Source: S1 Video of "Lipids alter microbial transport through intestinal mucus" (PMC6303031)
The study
The authors film single bacteria in maleate buffer (MB, pH 6.5) or in mucus scraped from pig small intestine, with or without a "fed state" medium (model bile plus partly digested soybean oil lipids), and measure the speed and straightness of each track.

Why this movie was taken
It is the condition with no mucus, lipid or bile. E. coli MG1655 expressing GFP from a plasmid were incubated in MB for 30 min at 37°C, then added to more MB in a well slide. Widefield fluorescence, 40x, cropped to a 220 x 206 pixel region; single panel. GFP signal is shown in grey. Trajectories from tracking software (ImageJ Mosaic plugin and a modified MATLAB routine were used) are overlaid as coloured lines with diamond markers; the paper does not explain the colours. Bacteria may go out of focus and tracks may be short. The caption says 20 s and the methods 30 frames per s, but the file has 286 frames, so the frame interval is uncertain. No clock or scale bar.

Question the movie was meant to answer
How do individual bacteria move in plain buffer, along what kinds of path and how fast?

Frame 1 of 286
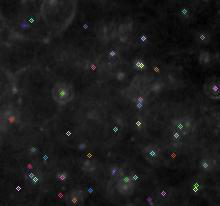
Each E. coli cell here is a rod roughly 2 µm long, filled with plasmid-encoded GFP that marks the cell body; the flagella carry no label. In motile E. coli, proton flow through the membrane turns several flagellar motors. Counterclockwise rotation bundles the filaments and drives a fairly straight run, commonly at 10-30 µm/s, while clockwise switching of one or more motors loosens the bundle and the cell tumbles to a new heading. At this scale viscosity dominates, so a cell stops almost at once when thrust stops, and an unpowered cell only jiggles by Brownian motion or drifts with the fluid. Maleate buffer offers no mucin network, lipid or bile, so tracks here should reflect the cells' own propulsion, probably run on internal energy reserves since the buffer supplies little obvious fuel.

At the start, the bacteria are scattered singly through the depth of the well, with a few close pairs and no large aggregate. Some are compact spots, while others are faint blurs or broad halos, as expected of cells above or below focus, so cells can enter or leave view by swimming vertically. The markers show detections with almost no path behind them, so this frame cannot yet separate swimmers from passive cells.

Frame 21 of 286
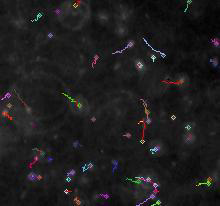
The E. coli now separate by how they move: some travel smoothly and persistently while others hardly move. Two neighbouring cells above a nearly stationary bright pair have drawn gently curved paths, about 20-25 camera pixels long in 20 frames. They diverge in heading, as cells under their own flagellar thrust would, and their gradual bends suggest steering by rotational diffusion or a nearby surface rather than tumbles. Other cells only shuffle over a few pixels, probably because they are weakly powered, tethered or swimming mostly along the optical axis.

Many paths share the same general direction, so slow flow may add to swimming; the near-still pair, if stuck to glass, would not feel it. At least one cell's defocus ring shrinks as it moves, which suggests a change of depth.

Several long straight segments appear within about three frames and probably join different cells, so they are poor evidence of fast runs. The arc in the lower group likewise combines at least two cells' tracks.

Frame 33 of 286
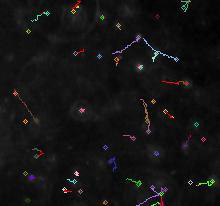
Several E. coli keep moving steadily, with no clear tumble among the most persistent paths. The two neighbouring cells extend their tracks by another 10-14 camera pixels in 12 frames, close to their earlier pace of about one pixel per frame. This fits sustained flagellar thrust with gradual reorientation, because a cell has almost no momentum to coast on in buffer. The apex between their trails is not an encounter: the first cell nears where its neighbour had been long before. A cell lower down advances about 11 pixels on a different heading, while the bright pair barely shifts.

Many other tracks still share a sideways component, so slow flow probably contributes and track length alone overstates self-propulsion. One cell that had been travelling now stays put under a broad halo; it may have slowed, or be moving mainly in depth.

Several tracks vanish, probably through defocus or lost linkage. The lower arc and abrupt straight segments break up too, supporting the earlier doubt that they were single-cell paths.

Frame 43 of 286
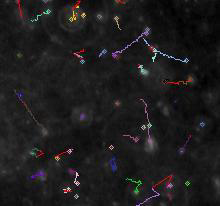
The two neighbouring E. coli are still running under sustained thrust, each adding 10-11 camera pixels in 10 frames on headings that bend only slightly. A faint cell near the left edge covers about 14 on a straight downward and sideways course, so pace varies between cells; the marker sitting at the old end of its trail belongs to a second cell that swam in from the edge and then hovered there. Others move up or down at the same time, so one uniform flow cannot explain these paths, although drift may contribute.

The bright pair shifts about 6-7 pixels, mostly late in the interval, as its signal broadens. This weakens the idea that it was stuck to glass; it may have been released, swum or drifted to another depth. One lower cell bends from sideways to downward travel, a possible tumble, though brief slowing plus drift would look similar.

The downward swimmer nears a defocused neighbour until their signals overlap and the neighbour's track ends; overlap in projection does not show contact. New straight segments probably join different cells.

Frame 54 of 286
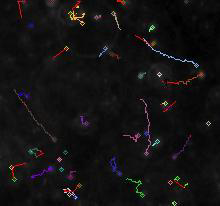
Most of the tracked E. coli are still running on their own flagellar thrust. The right-heading neighbour, the faint cell near the left edge and a cell at lower left each advance about 10-12 camera pixels in 11 frames. The neighbour dips near the end, which could be rotational diffusion or a brief tumble.

The other neighbour's track breaks, but a new track picks up at its last position and covers only about 6 pixels; if it is the same cell, its thrust has weakened or it is swimming partly in depth.

The bright pair moves steadily leftward and downward by about 5-6 pixels, against the common sideways drift. That favours self-propulsion over release into passive flow. A cell at lower right also heads left, by about 9 pixels.

The downward swimmer and its defocused neighbour separate, one continuing down and the other moving up and sideways, so any contact did not hold them together, although their identities could have swapped during overlap.

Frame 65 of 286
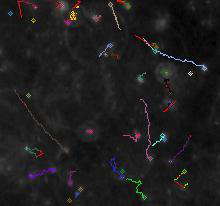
The E. coli increasingly differ in motion while sharing the same buffer, pointing to differences in propulsion and depth. The faint cell near the left edge is still running, about 15 camera pixels in 11 frames, faster than before, while the right-heading neighbour adds about 9. The lower-left cell, previously keeping pace, advances only about 2. It may be tumbling, losing thrust, held at a surface or swimming partly along the optical axis. Its near-halt also argues against strong drift at its depth.

The left-centre cell with a halo travels about 11 pixels down and sideways, its signal tightening into a compact spot before a halo returns. This suggests that it crosses the focal plane, so its projected path understates its speed.

The downward swimmer bends sideways without an obvious stop, favouring gradual reorientation, although a brief tumble remains possible. As the right-heading neighbour nears another bright cell, that cell's track ends, probably through overlap or defocus rather than any demonstrated contact.

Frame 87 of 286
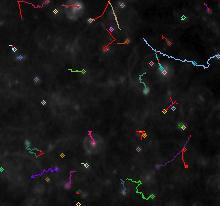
The most persistent E. coli swimmers now include one that reorients sharply. The right-heading neighbour slows to about 0.6 camera pixels per frame, turns upward, then heads sideways again at roughly 1 pixel per frame toward the field edge. The tight bend is the clearest tumble candidate so far: clockwise motor switching may have loosened its bundle, which then re-formed. Unseen flagella and possible linkage error leave this unproven.

The faint cell from near the left edge instead runs on for about 17 pixels in 15 frames with only gentle bending before its track disappears. The lower-right cell arcs left by about 14 pixels, against the commonly seen drift, favouring sustained self-propulsion.

Several lower-left cells move only 4-5 pixels in 22 frames, so weak thrust or tethering coexists with vigorous swimming in this buffer. The left-centre cell moves down about 12 pixels as its halo widens, consistent with leaving focus. The downward swimmer's track ends by frame 76, which alone does not show that it stopped.

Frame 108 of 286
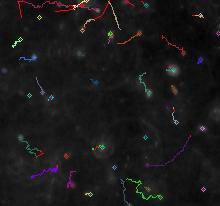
Individual E. coli keep propelling themselves on separate headings, so shared flow cannot explain their movement. Two overlapping cells right of centre separate: the compact one swims downward about 25 camera pixels in 21 frames, at a steady 1.2 pixels per frame, while its haloed companion moves only about 9 pixels sideways. The compact cell's track ends partway, but a new one probably follows the same bacterium, so its run outlasts either track.

The lower-right arcing cell covers about 9 pixels in 14 frames, then almost stops for the next seven. Since coasting is negligible, it may have lost thrust, tumbled, met a surface or turned along the optical axis.

A lower-left cell moves about 9 pixels up and left while a neighbour stays nearly still, probably tethered or weakly powered. The left-centre cell keeps its broad halo and shifts about 10 pixels sideways, so it has not simply left view; drift could contribute. The right-heading neighbour has left the field.

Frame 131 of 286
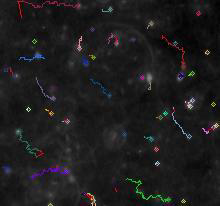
The clearest new event is a near-reversal, which in E. coli would need motor switching or a bundle re-formed at the other pole. The cell right of centre that had been travelling downward goes back up by about 16 camera pixels, slowly for the first 11 frames and then at roughly 1 pixel per frame. Its track breaks at the turn, so a swap between cells is possible, but the signal is continuous in position. It moves against several nearby cells heading downward, so shared flow does not explain it.

One of those covers about 19 pixels in 23 frames on an almost straight run. Another bends to straight down and advances about 13, a gentler reorientation. The haloed companion creeps and then nearly stops.

The left-centre cell's ring fades to a dim patch, supporting movement away from focus. The stalled arcing cell shows no recovery before its track ends, so whether it swims again is unknown.

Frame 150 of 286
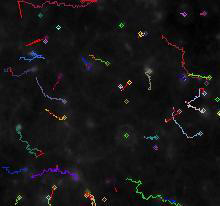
Some E. coli are now reorienting or slowing in unrestricting buffer. The cell that had just made the nearly straight downward run almost pauses, covering 2-3 camera pixels in six frames, then leaves at about 70° to its old heading, adding about 5 pixels in four frames before slowing again. Pause plus turn fits a tumble, though a swing through depth could look similar.

The near-reversing cell hovers, then creeps up only about 7 pixels as its signal broadens, so it has lost thrust or is swimming partly in depth.

Two overlapping cells near the right edge separate. The upper covers about 14 pixels in 10 frames before its linking becomes unreliable, while the brighter one covers about 14 in 19 as rings widen around it, consistent with defocus.

Several left-side cells advance 11-20 pixels in the shared sideways direction, so drift may inflate their speeds. A bright cell near the right edge barely moves while its neighbour travels 18 pixels, so it is probably tethered or lies at another depth.

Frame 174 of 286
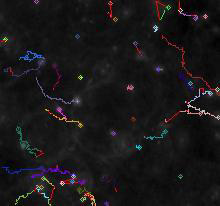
The E. coli's own propulsion is clearest among three lower-left neighbours. One runs up and sideways for about 23 camera pixels in 24 frames, while the other two each go about 14 the opposite way; the first and one of these converge until their markers overlap. A similar pair passes at left-centre, one cell following the shared sideways direction for about 18 pixels, then stalling within 2 pixels for the last six frames, while another comes up and back against it. Uniform drift may speed some cells and slow others, but it cannot produce these opposed paths.

A haloed cell at far left holds almost still for about 12 frames, then its signal appears about 18 pixels back along its trail. That could be a reversal after motor switching or tethering, although a second cell at another depth would look similar.

The near-reversing cell still creeps, about 8 pixels in 20 frames, brightening and then fading, so partial motion in depth remains plausible. The cell that paused and turned loses its track soon after frame 154, so whether it began a new run is unknown.

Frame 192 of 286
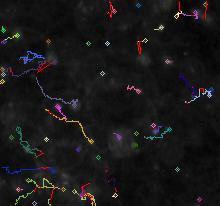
The clearest swimmer, an E. coli at left-centre, now shows a pause followed by a turn. It stays within about 2 camera pixels for some seven frames, until frame 175, then leaves about 40-55° further downward, at first near 2 pixels per frame and then near 1, covering about 19 pixels in 18 frames. Pause, turn and brisk departure fit a tumble after which the bundle re-forms, and the angle is ordinary: mean tumble turns in other studies are 57-68° (PMC4659942, PMC8291660). A swing through depth could look similar; sideways drift alone would not turn it downward.

Its partner, earlier moving the opposite way, now shifts only 2-3 pixels, so its run has ended, weakened or turned into depth. The near-reversing cell, now compact and bright, climbs up and sideways by about 11 pixels in 12 frames, then nearly stops, so its earlier creep was not lasting loss of thrust. A cell near the upper-left edge runs about 13 pixels. A bright cell at the right edge shifts only about 2 pixels, consistent with tethering or weak thrust, while the nearby cell that barely moved before now covers about 9.

Several long trails vanish between neighbouring frames, which shows lost tracking rather than stopped bacteria.

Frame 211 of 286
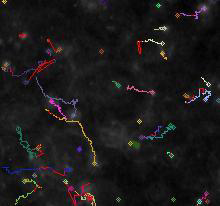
The left-centre E. coli is still running after its turn, so flagellar thrust outlasted the change of heading. It covers about 22 camera pixels in 19 frames and bends gradually to almost straight down. That smooth curve fits rotational diffusion or nearby-surface steering better than another tumble, and the halo that appears around it late suggests a change of depth.

Its partner creeps up and back again by about 9 pixels, so the earlier near-halt was not a permanent loss of motion. A hazy neighbour that had followed the shared sideways direction, then hesitated, now heads down by about 12 pixels. Pause plus turn makes it another tumble candidate, though defocus leaves this uncertain.

Two cells right of centre travel about 14 and 18 pixels sideways at fairly steady rates. The out-of-focus haze, which had drifted the same way at about 0.4 pixel per frame earlier, now hardly moves, at about 0.1, so these runs owe little to shared flow and are mostly the cells' own thrust. A bright lower-left cell moves only about a pixel, so it is probably tethered or barely powered. The abrupt straight links at far left probably join different cells rather than record fast reversals.

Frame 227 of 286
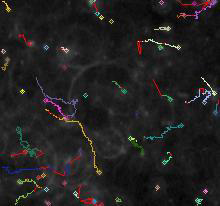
The E. coli keep swimming, but individual thrust fluctuates. The left-centre runner halts for about six frames, then resumes at about 0.8 camera pixel per frame on a heading some 40° more sideways, so it covers only about 10 pixels in 16 frames. Pause plus turn makes this another tumble candidate, though tilting into depth would look similar, and its earlier halo keeps that open.

Its hazy neighbour swings from downward to back against the earlier sideways direction, moving about 9 pixels; the out-of-focus haze now shows almost no drift, so this looks like self-propelled reorientation. Near the field centre, one cell goes downward by about 10 pixels while an adjacent one creeps up the opposite way, again showing independent propulsion.

Two cells right of centre hold steady runs of about 16 and 19 pixels. The second is relinked under a new track, whose straight leading segment is probably false. Another, below them, nearly pauses for eight frames and then resumes on a similar heading, so a stall need not end motility. Faint, very broad rings probably come from bacteria far from focus, where swimming goes untracked.

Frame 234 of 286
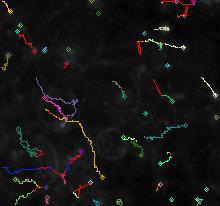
The E. coli keep adjusting thrust and heading individually rather than being carried together. A cell at upper left hardly moves for two frames, then sets off downward and sideways for about 8 camera pixels in five frames, one of the quicker bursts so far. An abrupt restart suggests that its flagellar bundle re-formed after a tumble or pause, although a tilt out of the optical axis into the image plane would also look like acceleration.

Near the field centre, the cell that had been creeping upward now moves about 7 pixels against the shared sideways direction, while its neighbour shifts only about 2. A lower-left cell likewise moves against that direction, by about 5 pixels, so drift cannot explain either path.

The left-centre runner covers about 6 pixels in seven frames, but in stop-and-go fashion: it holds still for about four frames, then advances about 5 pixels in three on nearly its old heading, so its thrust recovers. The two steady runners right of centre slow to about 0.7 and 0.4 pixel per frame. A long straight link near the lower edge appears in one frame and is probably false.

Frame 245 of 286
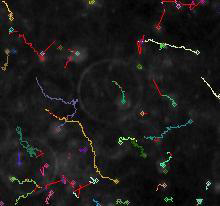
The left-centre E. coli keeps its thrust while changing heading again: it covers about 14 camera pixels in 11 frames, close to its best pace, and swings roughly 40° from downward to mostly sideways without stopping. A partial tumble or steering by a nearby surface could do this. The new heading matches the shared sideways direction, so drift may add to its speed. Its hazy neighbour still goes the opposite way, by about 6 pixels, as its halo persists.

Thrust fluctuates independently elsewhere. Of the two steady runners right of centre, the upper recovers to about 1.3 pixels per frame, while the second nearly stalls, shifting only 3-4 pixels. The lower cell beneath them, which had paused and resumed before, hesitates again and then continues upward and sideways. The upper-left burst proves brief, with most of its 10-pixel advance early, so its restart did not become a sustained fast run. Near the field centre, the cell moving against drift stalls, edges on, then hooks downward, a plausible tumble. The long straight link at upper right probably joins different cells.

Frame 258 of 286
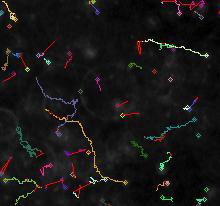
Several E. coli slow, turn or resume independently, as cells with separately switching motors would. The cell near the field centre completes the hook begun earlier: it moves down about 5 camera pixels, then roughly 4 back along the shared sideways direction before its track ends. This supports tumble-like reorientation, although drift could account for part of the return.

The left-centre runner covers only about 3 pixels in six frames, then about 6 in the next seven on nearly the same heading, so its thrust or tilt fluctuates without a turn. Its hazy neighbour nearly stalls, its opposing run interrupted. Right of centre, the upper runner adds about 10 pixels before halting for the last three or four frames, while the lower cell creeps 3 and then stops, arguing against strong drift there. Two other cells advance 7-9 pixels against the shared direction, favouring self-propulsion.

The upper-left cell probably continues under a new track, advancing about 7 pixels before slowing, so its run outlasted the initial burst.

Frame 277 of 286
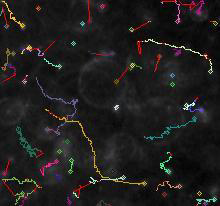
The E. coli now show several stall-turn-resume sequences, as intermittent flagellar thrust would give. Where the upper runner right of centre had just halted, a cell leaves on a heading about 70° away, mostly downward, for about 16 camera pixels in 19 frames. Pause plus turn would fit a tumble, but a fainter cell had come up from below to the same corner by about frame 261, and two signals lie side by side there for several frames. Either the runner turned, or the newcomer reversed and took over its track. At lower right, a cell circles within a few pixels, then departs nearly perpendicular to its incoming path, while the cell below it hovers and speeds up to about 1.2 pixels per frame.

The hazy left-centre cell restarts against the shared sideways direction, moving about 12 pixels, so its opposing run had only paused.

The left-centre runner and a trailing cell advance almost in parallel, 18-19 pixels each, so drift may help both. Yet the lower cell right of centre and a central bright cell barely move, consistent with surface attachment.

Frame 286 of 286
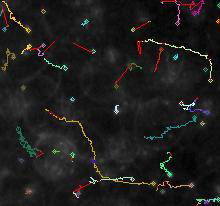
The E. coli finish as a mixed population in which sustained swimmers pass nearly immobile neighbours. The upper cell right of centre holds its new downward heading for about 9 camera pixels in nine frames, so a real run followed the corner; whether it is the runner after a tumble or the newcomer after a reversal stays open. The left-centre runner and its follower still move side by side at about 1 pixel per frame, and the cell ahead reaches about 1.3.

Near the right edge, two cells draw apart in nearly opposite directions by about 6 pixels each, which shared drift cannot explain. The lower cell right of centre stays put. The central bright cell steps about 3 pixels early, then holds, which suggests loose tethering or weak thrust rather than firm attachment. The hazy left-centre cell adds about 7 pixels before tracking loses it.

In plain buffer, then, runs are smooth or gently curved, interrupted by stalls and turns, at roughly 1 pixel per frame; without a scale or certain frame interval, true speeds remain unknown.

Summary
Each E. coli cell swims by turning flagellar motors, powered by proton flow, against a fluid in which it cannot coast. Stalls and turns therefore follow thrust and heading almost immediately. The flagella are unlabelled, so bundling and motor switching are inferred.

By frame 21, persistent swimmers had separated from cells that barely moved. One ran to frame 65, turned sharply around frames 65-87, then swam on out of the field. Near-reversal (frames 108-131) and pause and turn (131-150) followed in other cells, although track swaps remain possible; a stall, turn and run (255-286) involved two meeting cells, so its owner is uncertain. The left-centre runner was followed from about frame 125 to the end. It paused for about seven frames and turned near 175, paused for about six and turned near 218, then turned near 235 without an obvious stop.

Cells often moved in opposite directions in the same interval, so uniform drift cannot explain all the motion. Many tracks nevertheless shared a sideways component. The out-of-focus haze drifted the same way at about 0.4 camera pixel per frame until frame 150, almost stopped around 192-234, then moved at about 0.2. Nearly immobile cells persisted, and many others left or entered focus. Typical track speed fell only slightly.

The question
The movie answers this partly. Path form is fairly clear: in buffer, many cells follow smooth, gently curved paths, interrupted by stalls and turns, while others stay nearly in place (frames 65, 150, 234 and 286). The left-centre runner shows persistence best, its net displacement being roughly 85% of its path from frame 150 to 286 when followed in steps of three to eight frames.

Speed is answered only relatively. Clear swimmers move about 1 camera pixel per frame, with a spread of about 0.5-1.5; the typical tracked cell manages about 0.5. Without pixel size or certain frame interval, this cannot become µm/s. Drift, which early on is a sizeable fraction of swimming speed, motion in depth and false straight links also bias it. With no mucus shown, the movie cannot show mucus effects.

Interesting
1. Some stalls last about 6-12 frames, or 0.2-0.8 s if the interval is between 1/30 s and 20 s/286. Typical E. coli tumbles last nearer 0.1-0.2 s (PMC8291660, PMC4659942). These may be prolonged tumbles, brief surface adhesion or swimming in depth. Low to moderate confidence. Test with labelled flagella, 3D tracking and a smooth-swimming cheY mutant.

2. Vigorous swimmers and near-immobile cells share this buffer. They may differ in flagellar number, proton motive force or tethering. Confidence is high for the difference, low for its cause. Test by staining flagella and measuring membrane potential in the same tracked cells, adding an energy source, and passivating the glass.

3. Many cells share a sideways direction early, and this bias fades by more than half after about frame 150, together with the drift of the defocused haze. A bulk flow that varies with time, and perhaps depth, is likeliest; energy taxis, such as toward oxygen, is possible, since the haze is itself made of bacteria. Confidence is high for a shared bias that weakens, moderate for flow, low for taxis. Test with beads or paralysed motA cells at matched depths, then with sealed wells and taxis mutants.

